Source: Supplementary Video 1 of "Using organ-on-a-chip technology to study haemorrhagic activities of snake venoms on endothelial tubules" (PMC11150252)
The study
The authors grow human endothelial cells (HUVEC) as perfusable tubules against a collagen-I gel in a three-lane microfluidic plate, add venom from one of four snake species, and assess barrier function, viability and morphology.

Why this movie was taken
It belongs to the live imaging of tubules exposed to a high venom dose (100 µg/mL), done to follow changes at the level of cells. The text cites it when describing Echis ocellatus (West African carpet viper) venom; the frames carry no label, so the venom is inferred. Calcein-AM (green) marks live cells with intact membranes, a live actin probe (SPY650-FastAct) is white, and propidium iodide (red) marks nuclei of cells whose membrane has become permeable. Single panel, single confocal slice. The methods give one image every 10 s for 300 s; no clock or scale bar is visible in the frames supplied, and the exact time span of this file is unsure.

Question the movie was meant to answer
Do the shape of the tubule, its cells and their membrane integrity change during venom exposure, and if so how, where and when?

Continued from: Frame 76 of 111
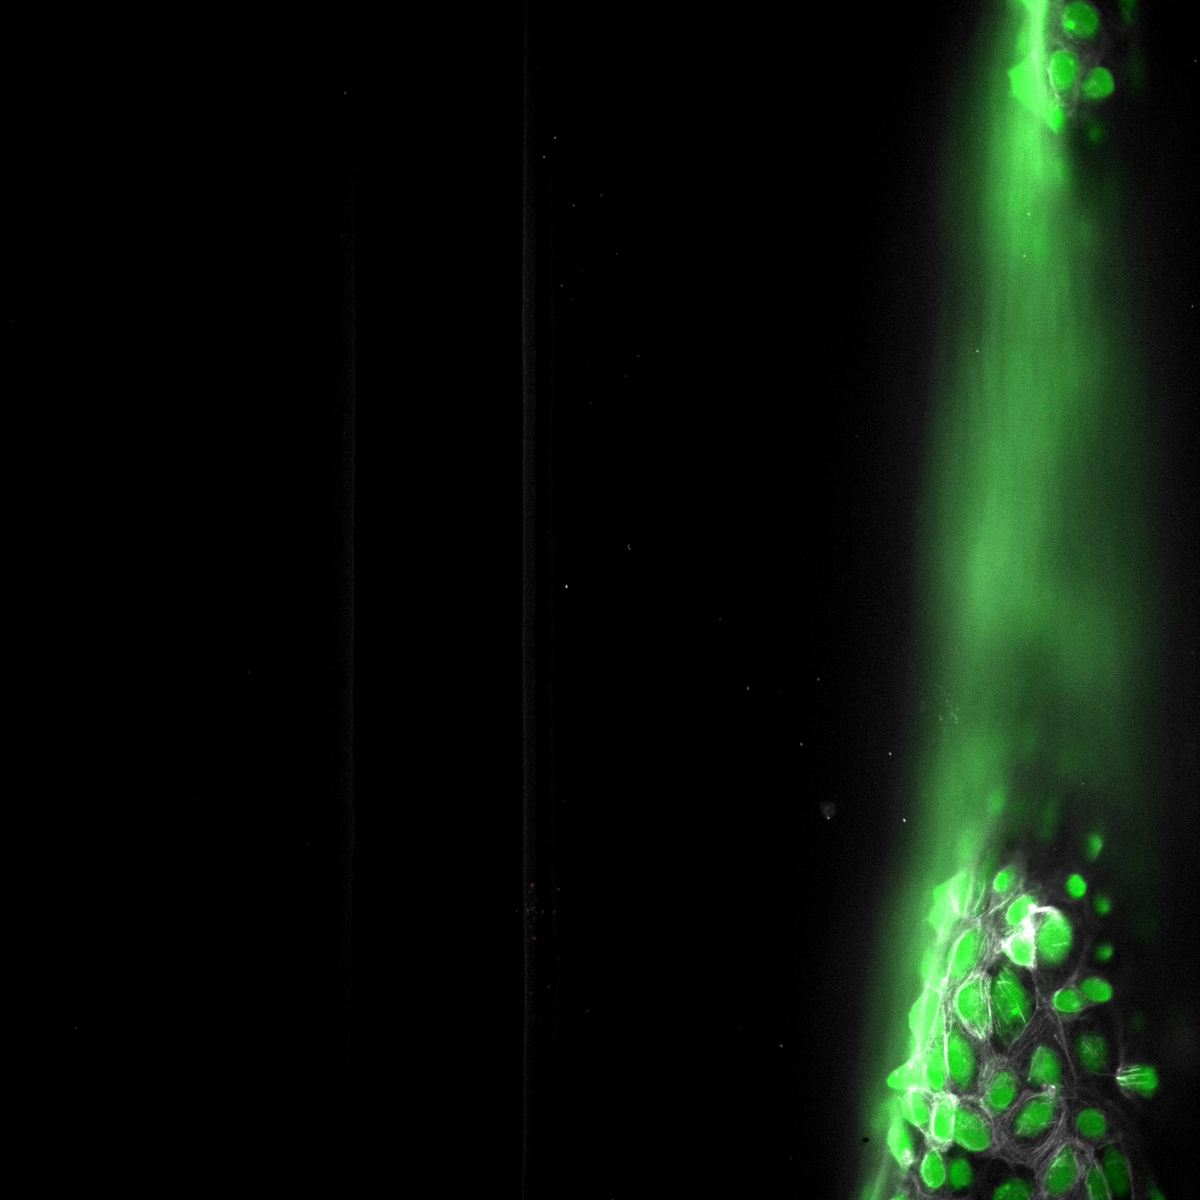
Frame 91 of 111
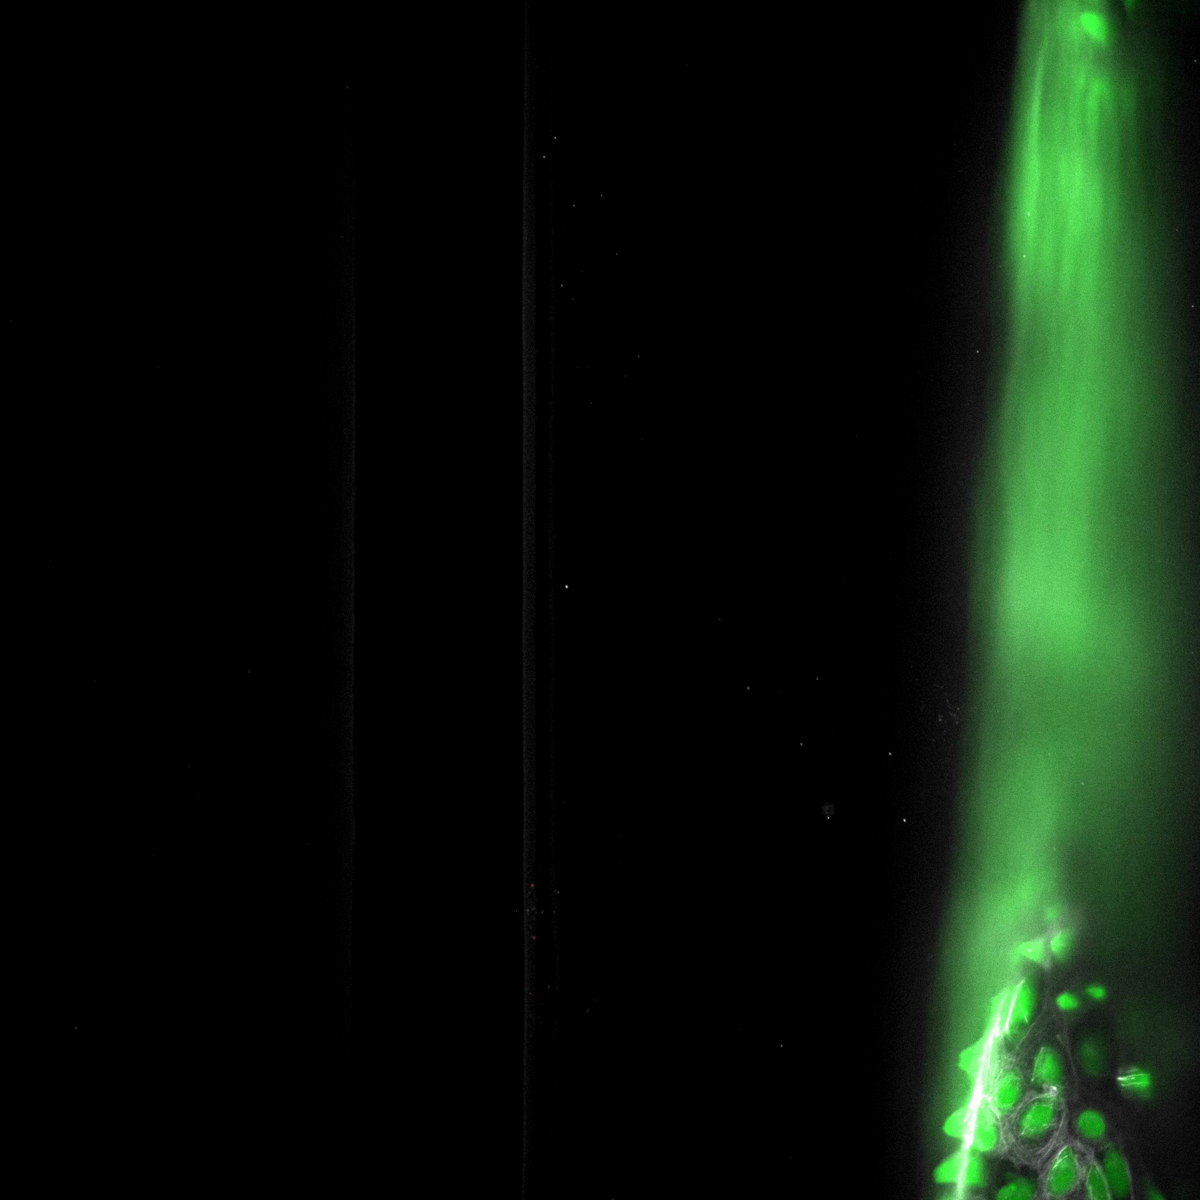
The endothelial wall keeps peeling from its support, and the fold is now recruiting cells that were interior. The actin-bright pair, which I thought was still anchored, holds its place at first, then dims and shrinks to calcein caps as it leaves the plane. The neighbouring cell with striped actin barely moves sideways, yet ends up on the rim as the fold reaches it. Along this front, actin resolves into one straight, bright line with peaked cell bodies outside it. This could be a cable of joined cells under tension, but an edge-on fold would also look brighter.

The retreat is slower than before and nearly even, and it almost empties the upper island. The off-plane calcein band shifts inward, brightens and gains lengthwise streaks, probably living cells gathered into folds along the tubule. Late in the interval the streaks in its upper part begin to creep toward the lower island, the first sign that the freed wall also moves lengthwise. A few right-hand cells still hold, so anchorage is failing unevenly. Propidium iodide shows only tiny specks off the wall and no new nuclei, so visible membrane failure still lags behind detachment.

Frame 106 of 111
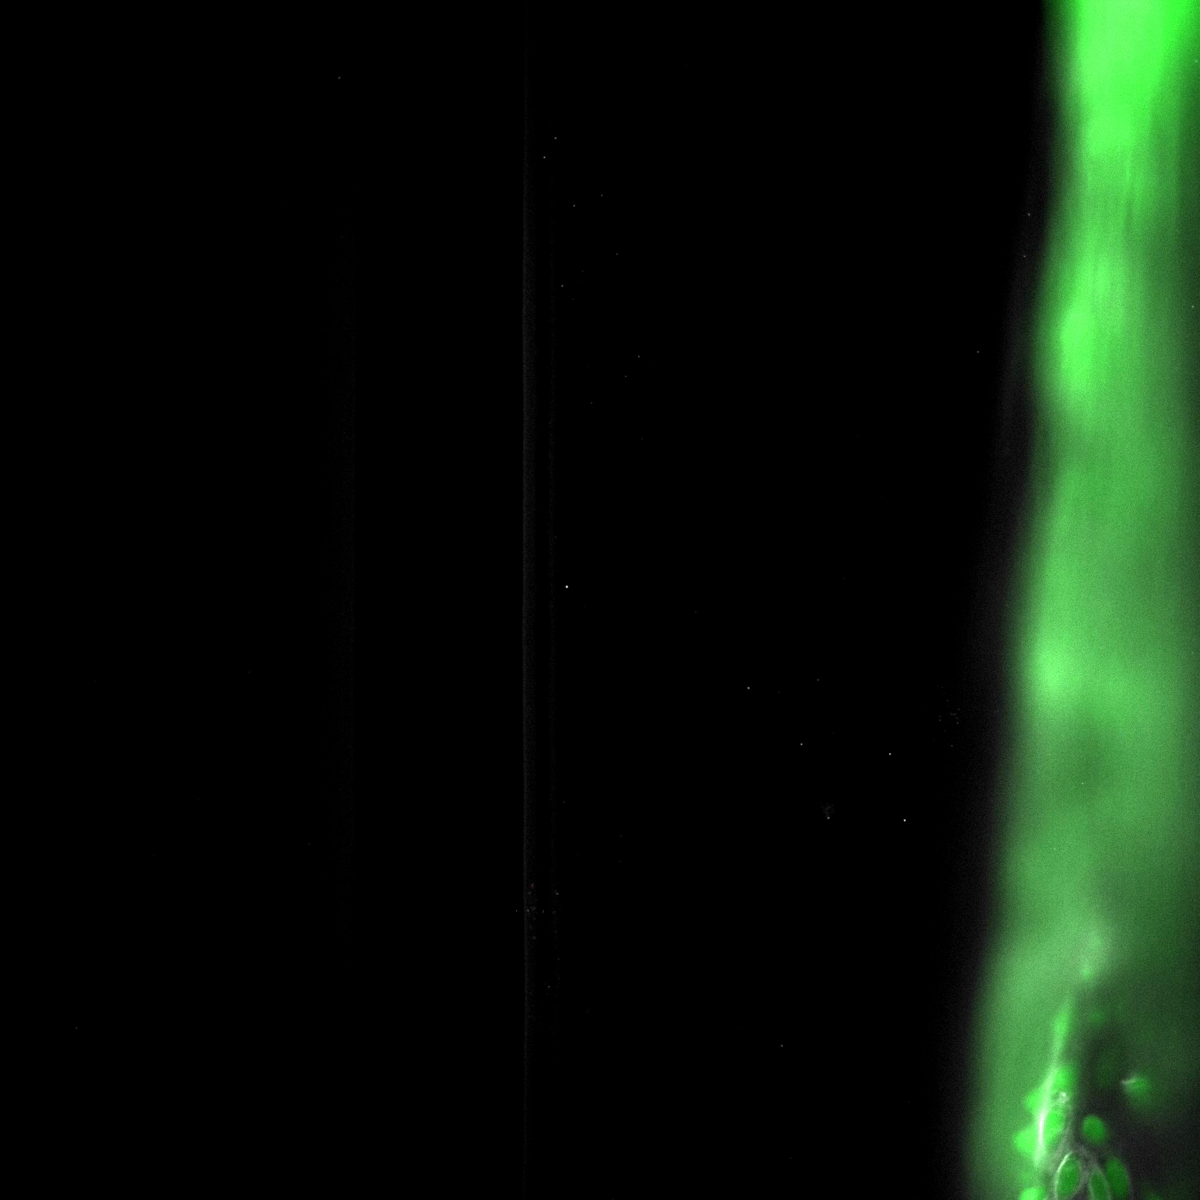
The detached endothelial wall, no longer held along its flank, is now gathering lengthwise as well as inward. The off-plane calcein band recoils from its outer edge and becomes lumpy, and its slide along the tubule quickens steadily through the interval. Its upper bulge slides furthest toward the remaining island and the middle one moves less, while fixed background specks stay put. That gradient suggests shortening along the tubule, probably as residual actomyosin tension pulls poorly anchored tissue toward a part that still grips; flow could also push it.

A thin, straight strand stays behind as the bulge pulls away, loses calcein signal and fades. It may be a stretched cell margin or a strip of actin and matrix; its identity is unclear.

The last in-plane cells of the upper island are gone. The lower rim has advanced through the striped-actin cell, leaving a few holdouts. The band brightens overall, especially at its upper end, where a dense, calcein-bright mass comes into view in the last images. No new propidium-iodide-positive nuclei appear, so the gathered cells probably remain membrane-intact.

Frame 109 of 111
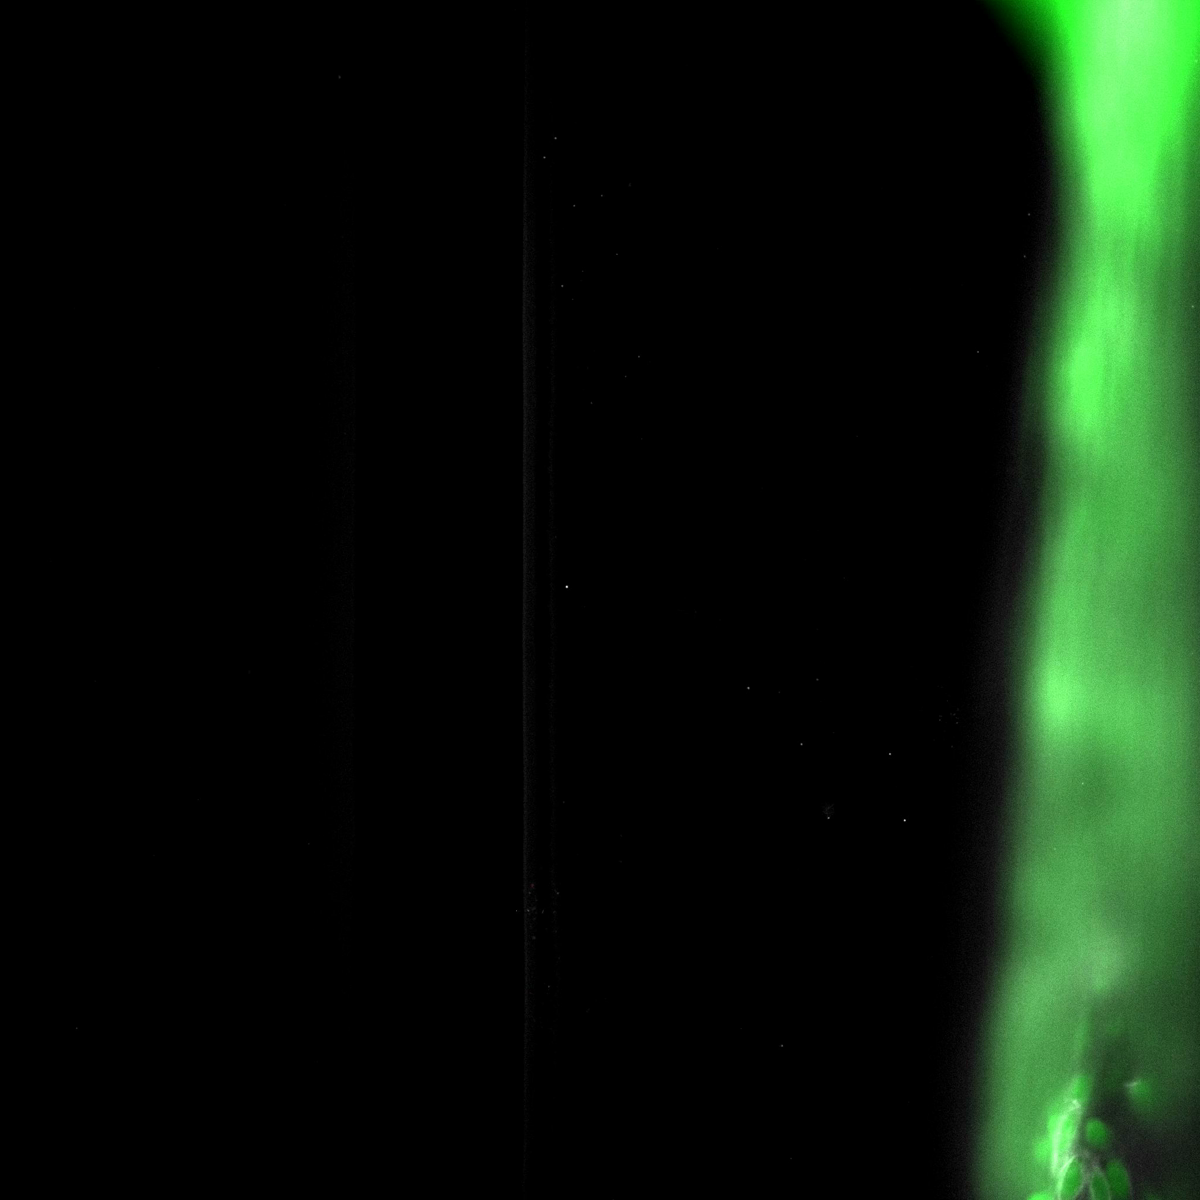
The detached endothelial wall is still sliding and shortening lengthwise, in its largest step so far, drawing more tissue into view from further up the tubule. The dense, calcein-bright mass that had just appeared at the upper end advances furthest and now shows a flared shoulder. The bulges below it follow by smaller steps, the haze just above the remaining island moves least, and the holdout cells and background specks stay almost still. This graded displacement strengthens the idea of loosened tissue being compressed toward a part that still grips, although flow pushing from upstream would look much the same.

The incoming mass has a pale core, probably actin and calcein signal from cells stacked in folds, though saturation may contribute. At the island, the rim loses its extended tip and its peaked cells draw together, so peeling continues there too. No propidium-iodide-positive nuclei appear, and the gathered tissue keeps a strong calcein signal. To the end, then, the movie shows a living wall losing its hold before any visible membrane failure, with off-plane nuclei still harder to judge.

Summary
Junctions, actomyosin tension and matrix anchorage together keep an endothelial tubule open. In this movie anchorage appears to fail while the cells remain joined and calcein-positive. Times are given as frames because no clock is visible. Each image is held for three frames, giving 37 time points, or about six minutes if they are 10 s apart; that exceeds the stated 300 s, so the span stays uncertain.

At frame 1 the wall is continuous, though its outline is already uneven. Both flanks draw inward from the first new images, and the left retreat spreads down the tubule, reaching the lower bulge by frame 31. Retreat is continuous, with one broad quickening at about frames 49–70. By frame 61 the waist has left the slice, separating two in-plane islands still bridged by blurred calcein. The upper island is nearly gone by frame 91, and the lower one keeps shrinking. From about frame 91 the detached tissue also moves lengthwise, faster with each image, and a dense calcein-bright mass comes into view from further up at about frames 103–109.

Venom metalloproteinases cutting matrix or adhesions, with existing tension then pulling the sheet in, would explain this sequence. In other cultures such enzymes detach endothelial cells, which stay viable for hours (PMC4848620). The movie does not show the molecular step.

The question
The movie answers clearly for shape and partly for cells and membranes. The tubule wall changes greatly: flanks retract first (frames 1–31), the waist leaves the slice (by frame 61), then the upper island goes and the tissue gathers (frames 91–109). Rim cells become peaked or edge-on, while interior cells largely keep their shapes and actin fibres until the fold reaches them. No new propidium-iodide-positive nuclei appear, so retraction precedes detectable permeabilisation. Calcein persists but is not constant: in seated interior cells it falls by roughly half to two-thirds by frame 46, more than actin, then levels off. Bleaching or partial dye loss could cause this. Off-plane nuclei are hard to judge, later death is not excluded, and one slice cannot separate narrowing from movement in depth. Without an untreated control here, venom causation rests on the study's design.

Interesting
First, retreat runs down the flank in order, and tethers with nearly fixed tips lengthen before fading (frames 19–28 and 61–70). Adhesions may fail one after another, each loss loading the next. I am confident of the order and the tethers, less of the cause. Tracking rim speed alongside labelled paxillin or integrin, with and without a metalloproteinase inhibitor, would test it.

Second, the advancing rim carries a straight, actin-bright line (frames 31 and 91). It could be a multicellular tension cable or merely a fold seen edge-on, and I cannot choose. Z-stacks, myosin light-chain staining and laser cutting, looking for recoil, would distinguish these.

Third, detached tissue shifts lengthwise in a graded way, most at the upper end and least near the holdouts (frames 91–109). Stored contractile tension or flow could drive this. The gradient is clear, its cause uncertain. Blebbistatin, stopped flow and tracer beads would separate them.

